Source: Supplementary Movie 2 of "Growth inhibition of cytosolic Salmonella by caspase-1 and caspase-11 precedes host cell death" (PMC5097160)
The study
The authors infect mouse macrophages and fibroblasts with Salmonella Typhimurium and follow bacterial load and host cell membrane integrity in single cells, comparing cells with and without the inflammatory caspases 1 and 11. They often use a sifA mutant, whose vacuole is unstable, so that many bacteria are released into the cytosol from about 6 h after uptake.

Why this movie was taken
It shows the sifA mutant in immortalized bone-marrow-derived macrophages from wild-type C57BL/6 mice (both caspases present). Companion movies show wild-type bacteria in the same cells and the mutant in caspase-deficient cells. Green: GFP-expressing bacteria. Red: propidium iodide, a dye in the medium that cannot cross an intact plasma membrane and stains cells that have lost membrane integrity. Grey: transmitted-light image of the cells. Single panel, confocal, 40x objective, one frame every 15 min; the printed clock runs from 02:00 to 12:00 hours after uptake. No scale bar is visible.

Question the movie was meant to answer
How do the number of bacteria per macrophage and the propidium iodide staining of the macrophages behave over time?

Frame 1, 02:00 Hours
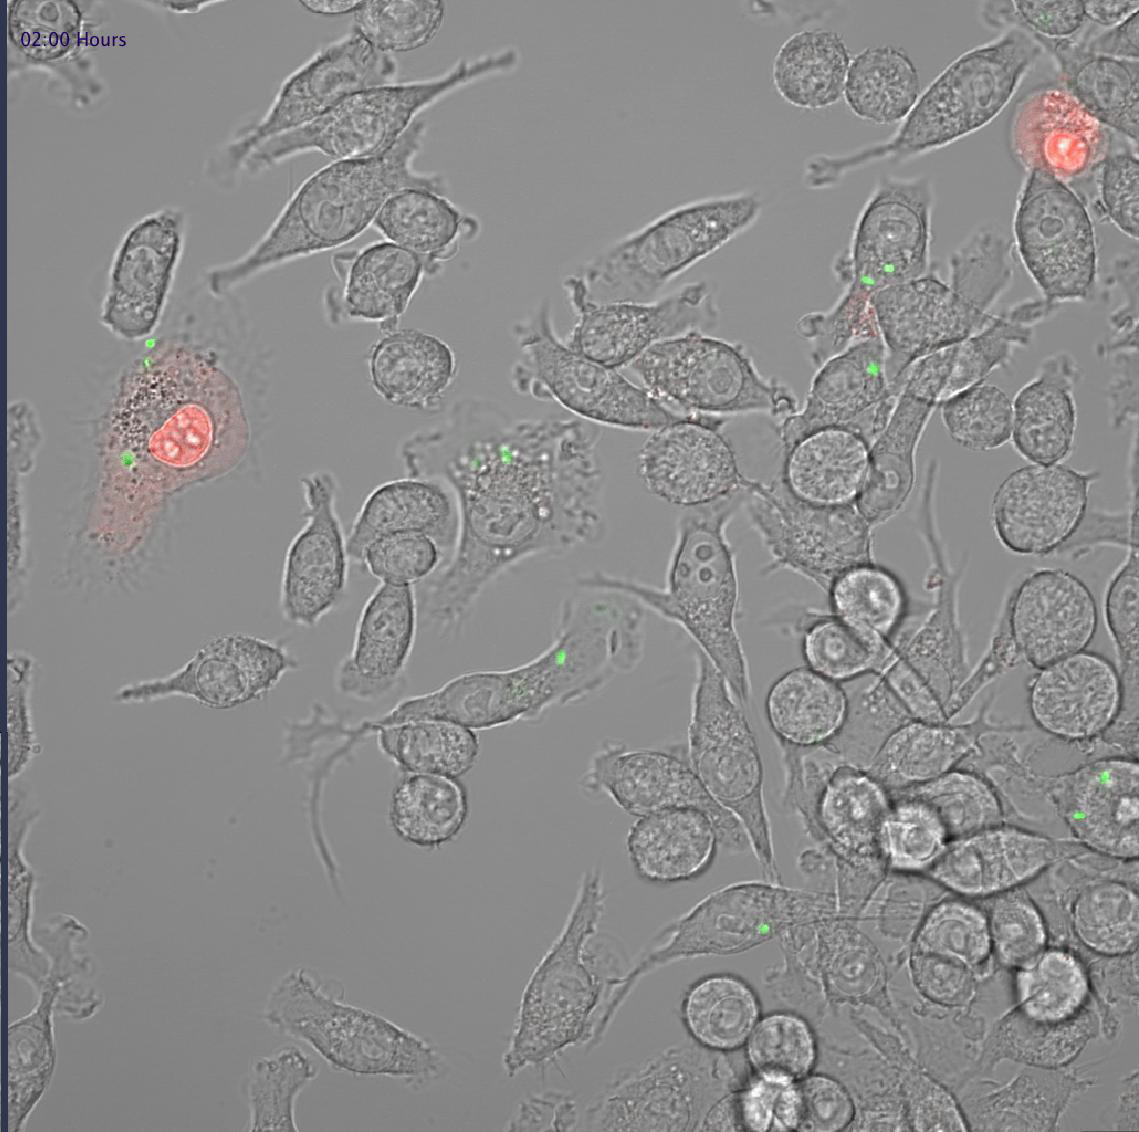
These macrophages have engulfed Salmonella and normally hold it in a membrane-bound vacuole. In wild-type bacteria the secreted effector SifA helps keep that vacuole intact; without it, many bacteria are expected to slip into the cytosol from about 6 h. There they find nutrients, but also surveillance: from other work, cytosolic LPS activates caspase-11, and flagellin or secretion-system proteins activate caspase-1 through NAIP/NLRC4. Both caspases cleave gasdermin D, which perforates the plasma membrane (pyroptosis). The movie therefore sets bacterial growth against host membrane integrity.

At 2 h the infection is sparse. Most macrophages exclude propidium iodide, keep spindle-shaped or rounded bodies, and show no GFP bacteria; infected ones carry only one or a few small foci. A broadly spread, vacuole-rich macrophage harbours bacteria yet stays dye-free, so infection alone has not breached its membrane.

Two macrophages are already permeable, their nuclei bright because propidium iodide binds DNA, with fainter staining of the cytoplasm, probably RNA. One is flattened, with GFP foci over and beside it; the other is rounded, without obvious bacteria. These deaths precede the expected bulk vacuole escape, so they may reflect early caspase-1 activation during invasion, or damage unrelated to infection. GFP alone cannot tell whether bacteria are vacuolar or cytosolic.

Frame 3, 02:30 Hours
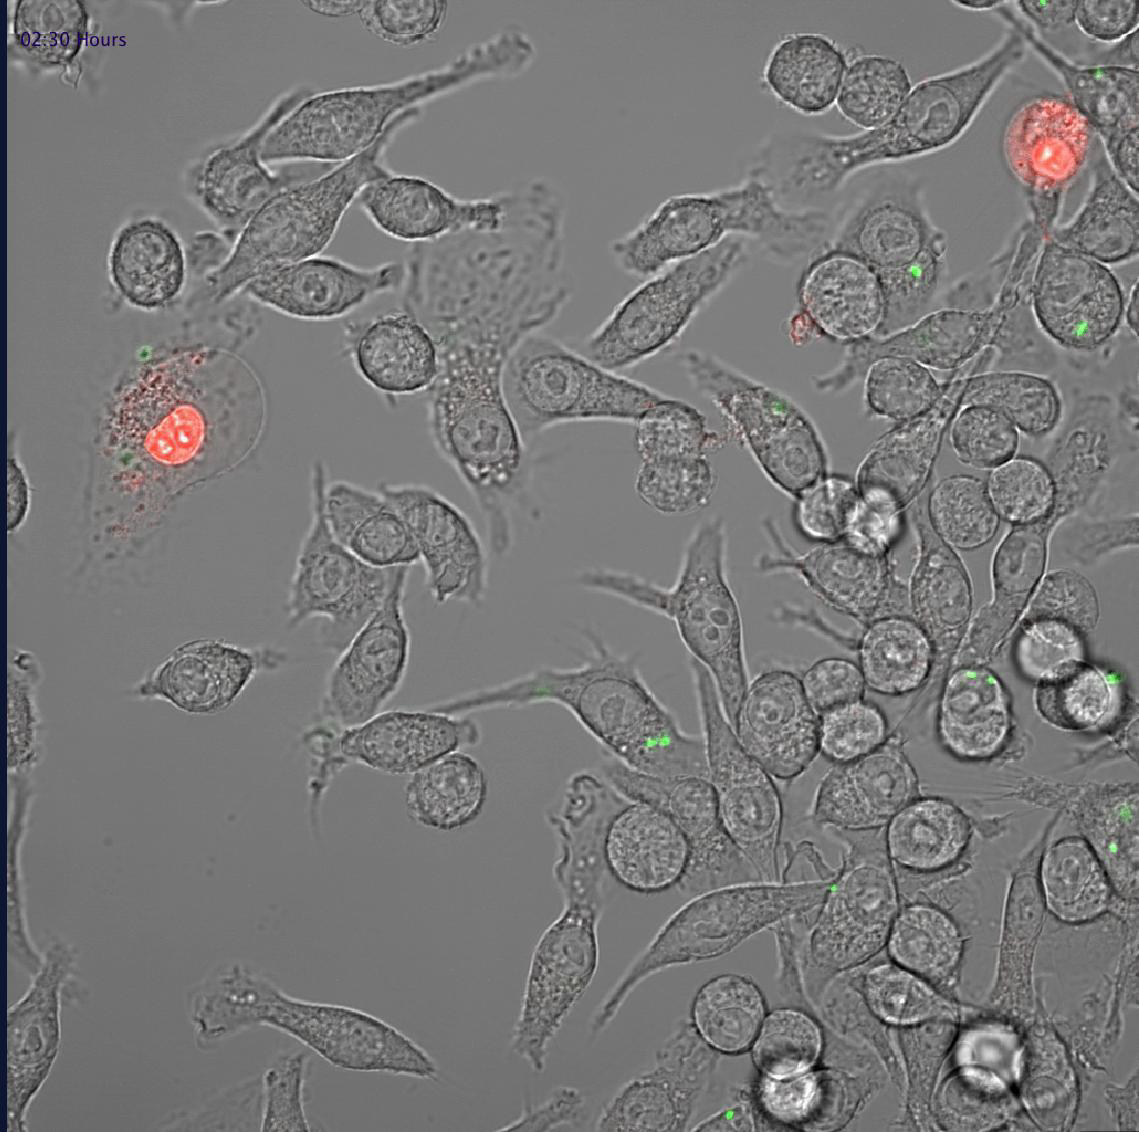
The early deaths have not spread: over this half hour no further macrophage takes up propidium iodide, so infected cells are still keeping their membranes intact. Bacterial load is also essentially flat, with one or a few GFP foci per infected cell. Foci come and go as the macrophages crawl and round up through a thin optical section, so small changes in number cannot be read as growth or killing. The vacuole-rich macrophage has drawn into a polarised, migrating shape and stays dye-free, though its bacteria are no longer visible in this plane.

The flattened dead macrophage keeps changing. Its nucleus shrinks and brightens, its diffuse cytoplasmic staining fades to granules, and a thin, clear membrane balloon stands out on one side. This fits pyroptosis, in which water enters through gasdermin pores, soluble contents leak out and the nucleus condenses, but other lytic deaths can look similar. Its associated GFP foci dim, perhaps because the bacteria are damaged or out of focus.

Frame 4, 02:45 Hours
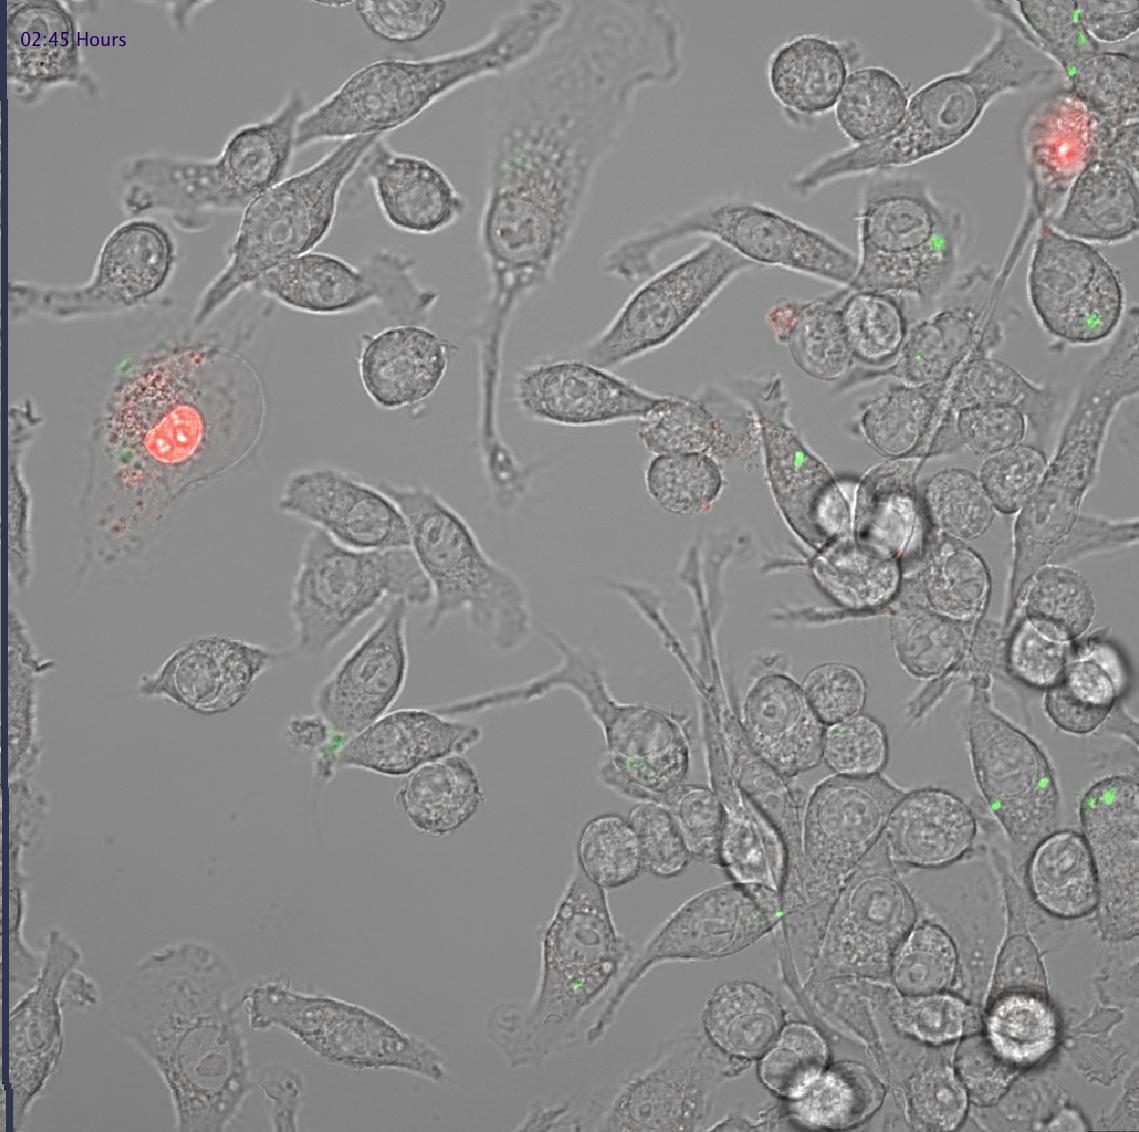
The infected macrophages still hold both their bacteria and their membranes: no further cell fills with propidium iodide in these 15 minutes, and most visible infections remain one or a few GFP foci. Foci brighten in some hosts and dim in others as the cells change shape, with no consistent rise, so this is better explained by movement through the optical plane than by growth or killing.

Living and dead cells now contrast sharply. The vacuole-rich macrophage advances on a broad lamella and draws out a long, thin tail, which takes working actin and adhesion turnover; faint GFP signal in its body may be its bacteria returning to focus. The flattened dead cell barely changes, its membrane balloon fixed in place, so its swelling has probably ended. The rounded dead cell has lost its smooth outline and looks smaller and ragged, suggesting collapse, though it is also less sharply focused. Small dye-positive fragments cling to macrophages whose nuclei exclude the dye, and are probably debris from earlier deaths.

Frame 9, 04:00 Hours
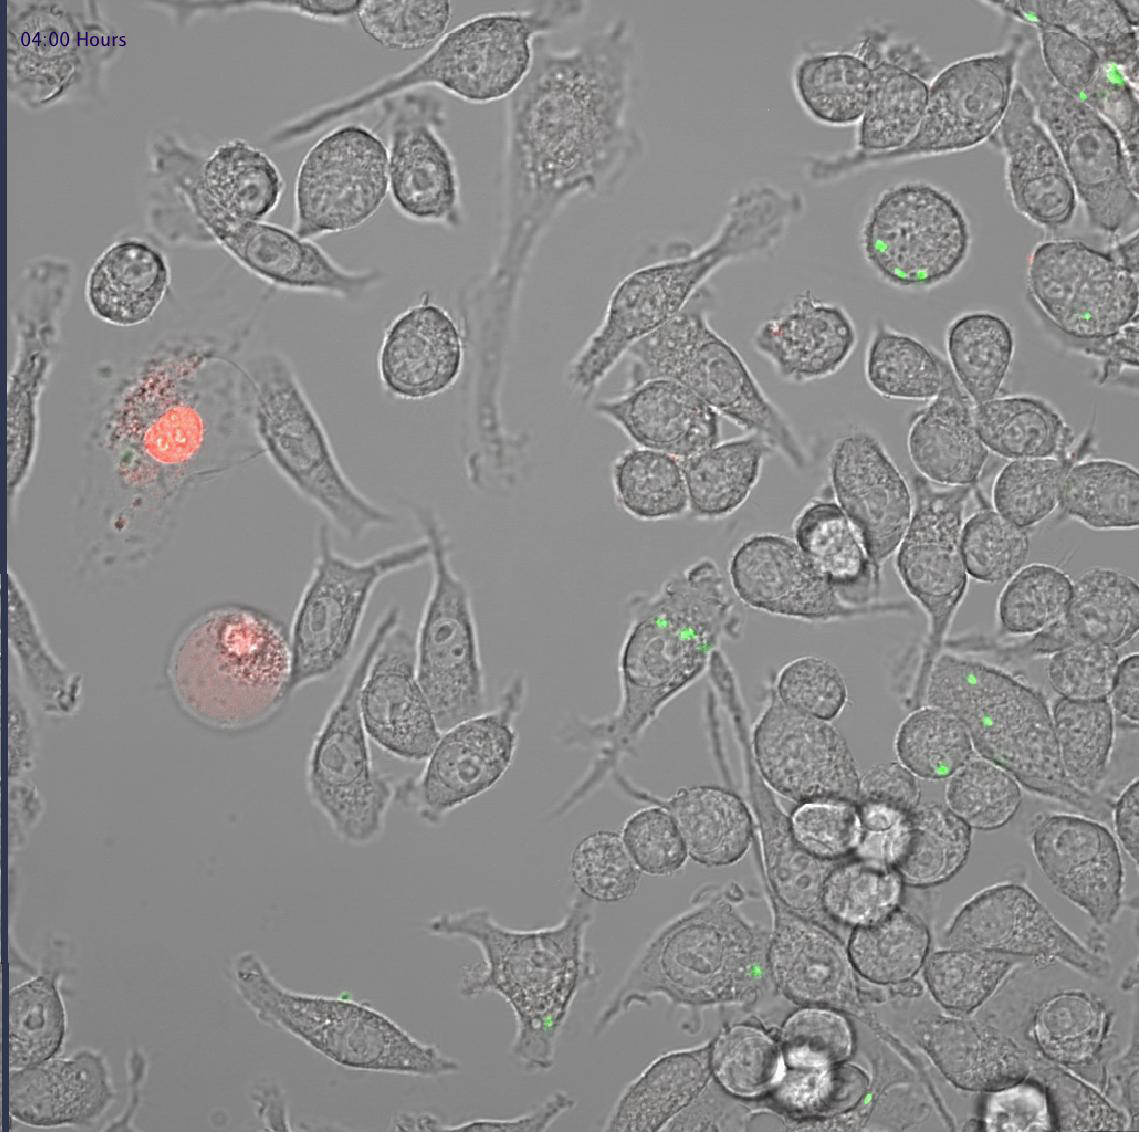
A third macrophage has now died by lysis, and its death can be followed from the start. The cell was spindle-shaped and dye-free at 02:45. It retracted and rounded, then by 03:30 swelled into a thin-walled balloon with its contents pushed to one side. Propidium iodide was only faint at 03:45, and by 04:00 it fills the cell and marks a compact nucleus. Swelling before obvious dye entry fits pyroptosis, where ion and water flux through gasdermin pores probably precedes full membrane rupture. No GFP bacteria are seen in this cell, so they may lie outside the section, or the death may be unrelated to infection.

The older corpses are being overrun by living macrophages. The rounded corpse drops from view by 03:00 as a macrophage spreads over its site; only faint dye with refractile debris shows in or under a nearby infected cell at 03:15 and 03:30, so it has been buried, shifted out of the thin section or partly taken up. The flattened corpse keeps its thin balloon, now indented by the macrophage beside it.

Most infected macrophages stay dye-free. Two now show several foci, a possible modest increase, but their counts fluctuate with shape and focus, so growth is not established.

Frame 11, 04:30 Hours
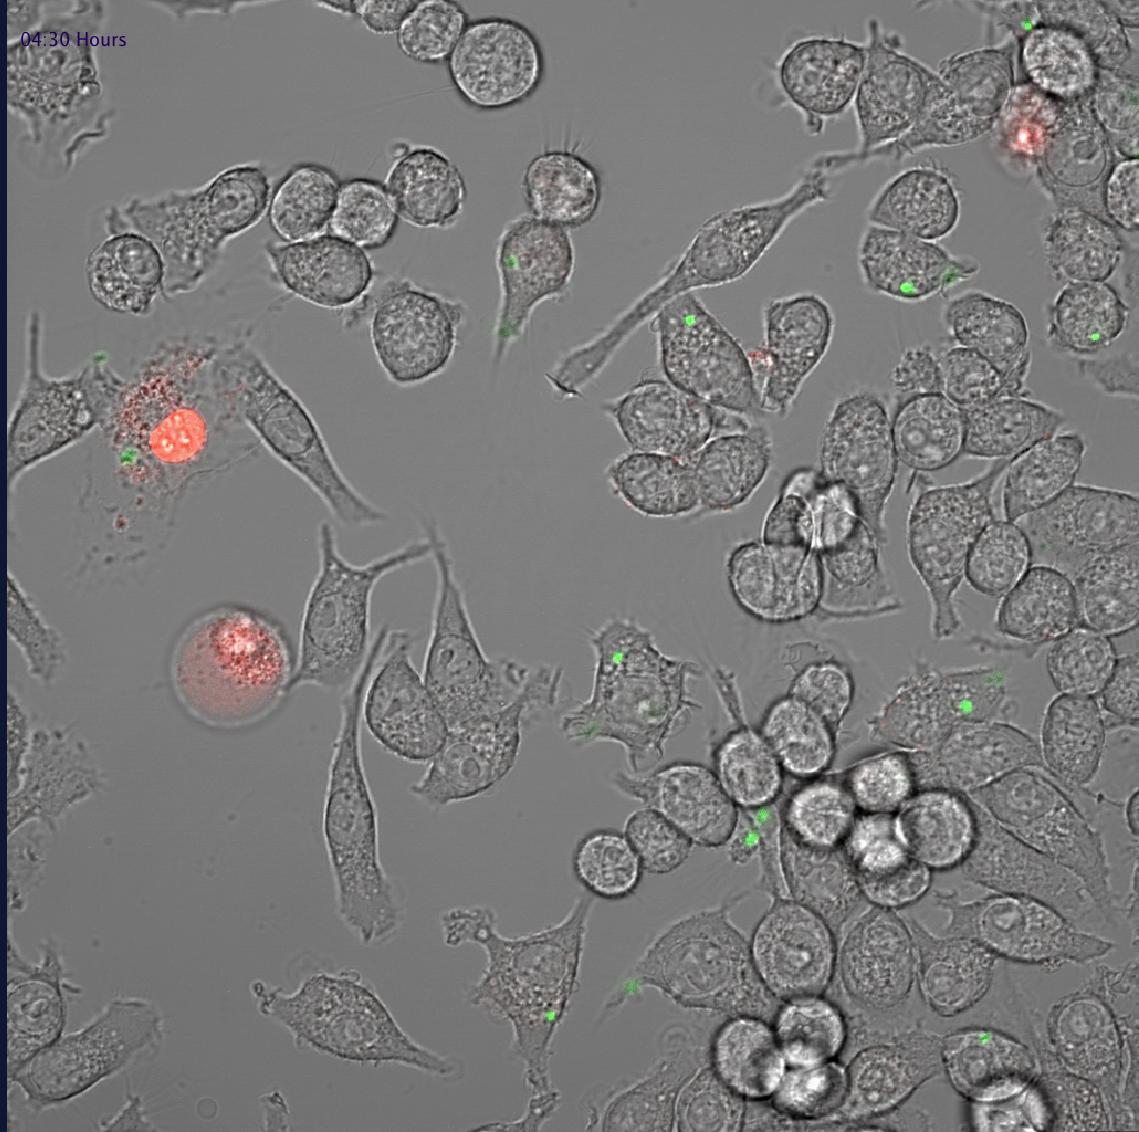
Infected macrophages are still completing their cell cycle. The vacuole-rich host, broad and long-tailed at 04:00, draws up into a smooth teardrop by 04:15 and becomes two touching, dye-free cells by 04:30; GFP is visible only in the daughter that keeps the tail. The smooth, spherical macrophage with three GFP foci is likewise replaced by two smaller adjacent cells by 04:15, with bacteria visible in only one. Host division can therefore redistribute bacteria and lower the count per cell without killing.

A bright, dye-positive body also appears in the crowded upper-right group at 04:30, in what was an empty gap between cells at 04:15. It is ragged with one bright spot, much as the rounded corpse looked at 02:45, and lies within a cell diameter of where that corpse disappeared. It is therefore probably the old corpse brought back into the section by moving neighbours rather than a fresh lysis, though a newly lysed cell carried into the gap is not excluded. The ballooned corpse stays inflated, its dye more concentrated in the condensed contents.

Load is otherwise flat: the macrophage that showed several foci at 04:00 now has one bright focus and faint ones, so the possible increase seen then is not supported.

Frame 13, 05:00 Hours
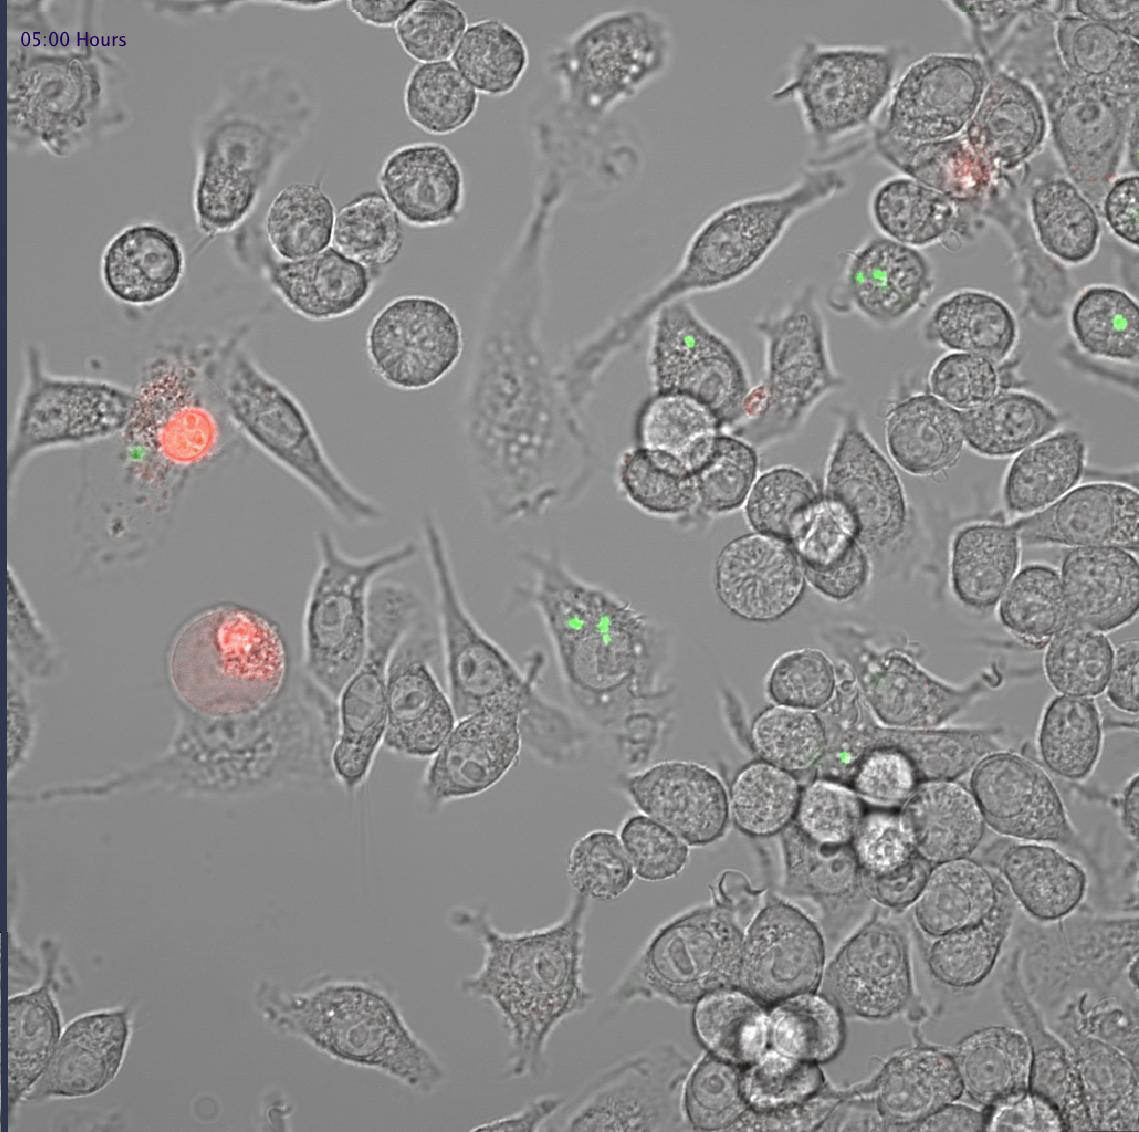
No further macrophage visibly loses membrane integrity in this half hour, so the lysis at 04:00 has not started a wave, and infected hosts still exclude propidium iodide. The dye-positive body in the upper-right group brightens at 04:45, then becomes fainter by 05:00 as living neighbours press over it. It may be leaking or being engulfed, but because dye there rises before it falls, movement through the thin section explains at least part of the change. The ballooned corpse remains inflated, its dye concentrated in condensed contents, while a macrophage spreads against it.

The daughters of the vacuole-rich host crawl apart but stay joined by a thinning bridge, as in late cytokinesis, and both carry vacuoles.

Bacterial load varies between hosts. A rounded macrophage and a broadly spread one each show several GFP foci at 05:00, which could be early replication, but bacteria coming into focus would look the same. The spread cell cannot be traced with certainty because infected neighbours moved too far between frames. Other hosts lose visible foci without dying, probably mostly by focus or movement, though killing is not excluded.

A large spherical macrophage without visible bacteria is replaced by two smaller ones by 04:45, probably a division, so bystanders still proliferate.

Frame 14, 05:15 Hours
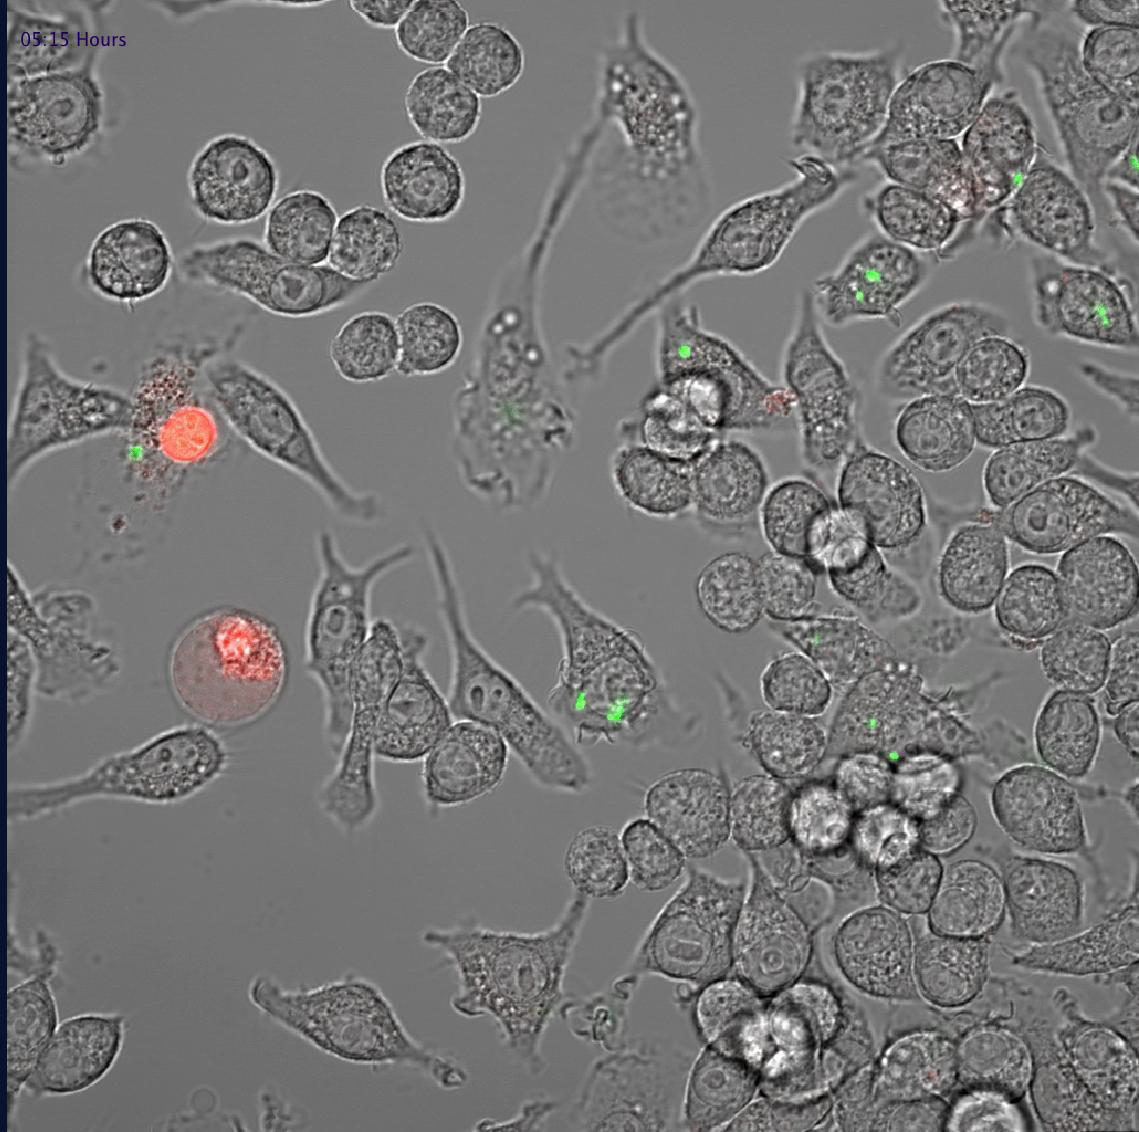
The infected macrophages are keeping their bacteria and their membranes: none newly takes up propidium iodide. The spread host with several GFP foci at 05:00 can now be followed. It contracts into a tapered, polarised cell with retraction fibres at one edge, and its bacteria shift to that side of the nucleus as two bright clusters. Persistence of the clusters in a traceable, dye-free host argues against a brief focus artefact, and early replication is plausible, but gathering of existing bacteria as the cell contracts could look the same. The rounded host nearer the upper-right group flattens and also keeps its foci.

The daughters of the vacuole-rich host are still tethered by a long, thin bridge, so final separation is slow. Bystanders continue to divide: two large spherical macrophages without visible bacteria, their interiors radially textured at 05:00 as expected in mitosis, are each replaced by a touching pair of smaller cells.

The upper-right corpse fades further among living neighbours, which fits leakage, clearance or displacement out of the section. The balloon persists, while the macrophage spread beside it draws into an elongated, tailed shape.

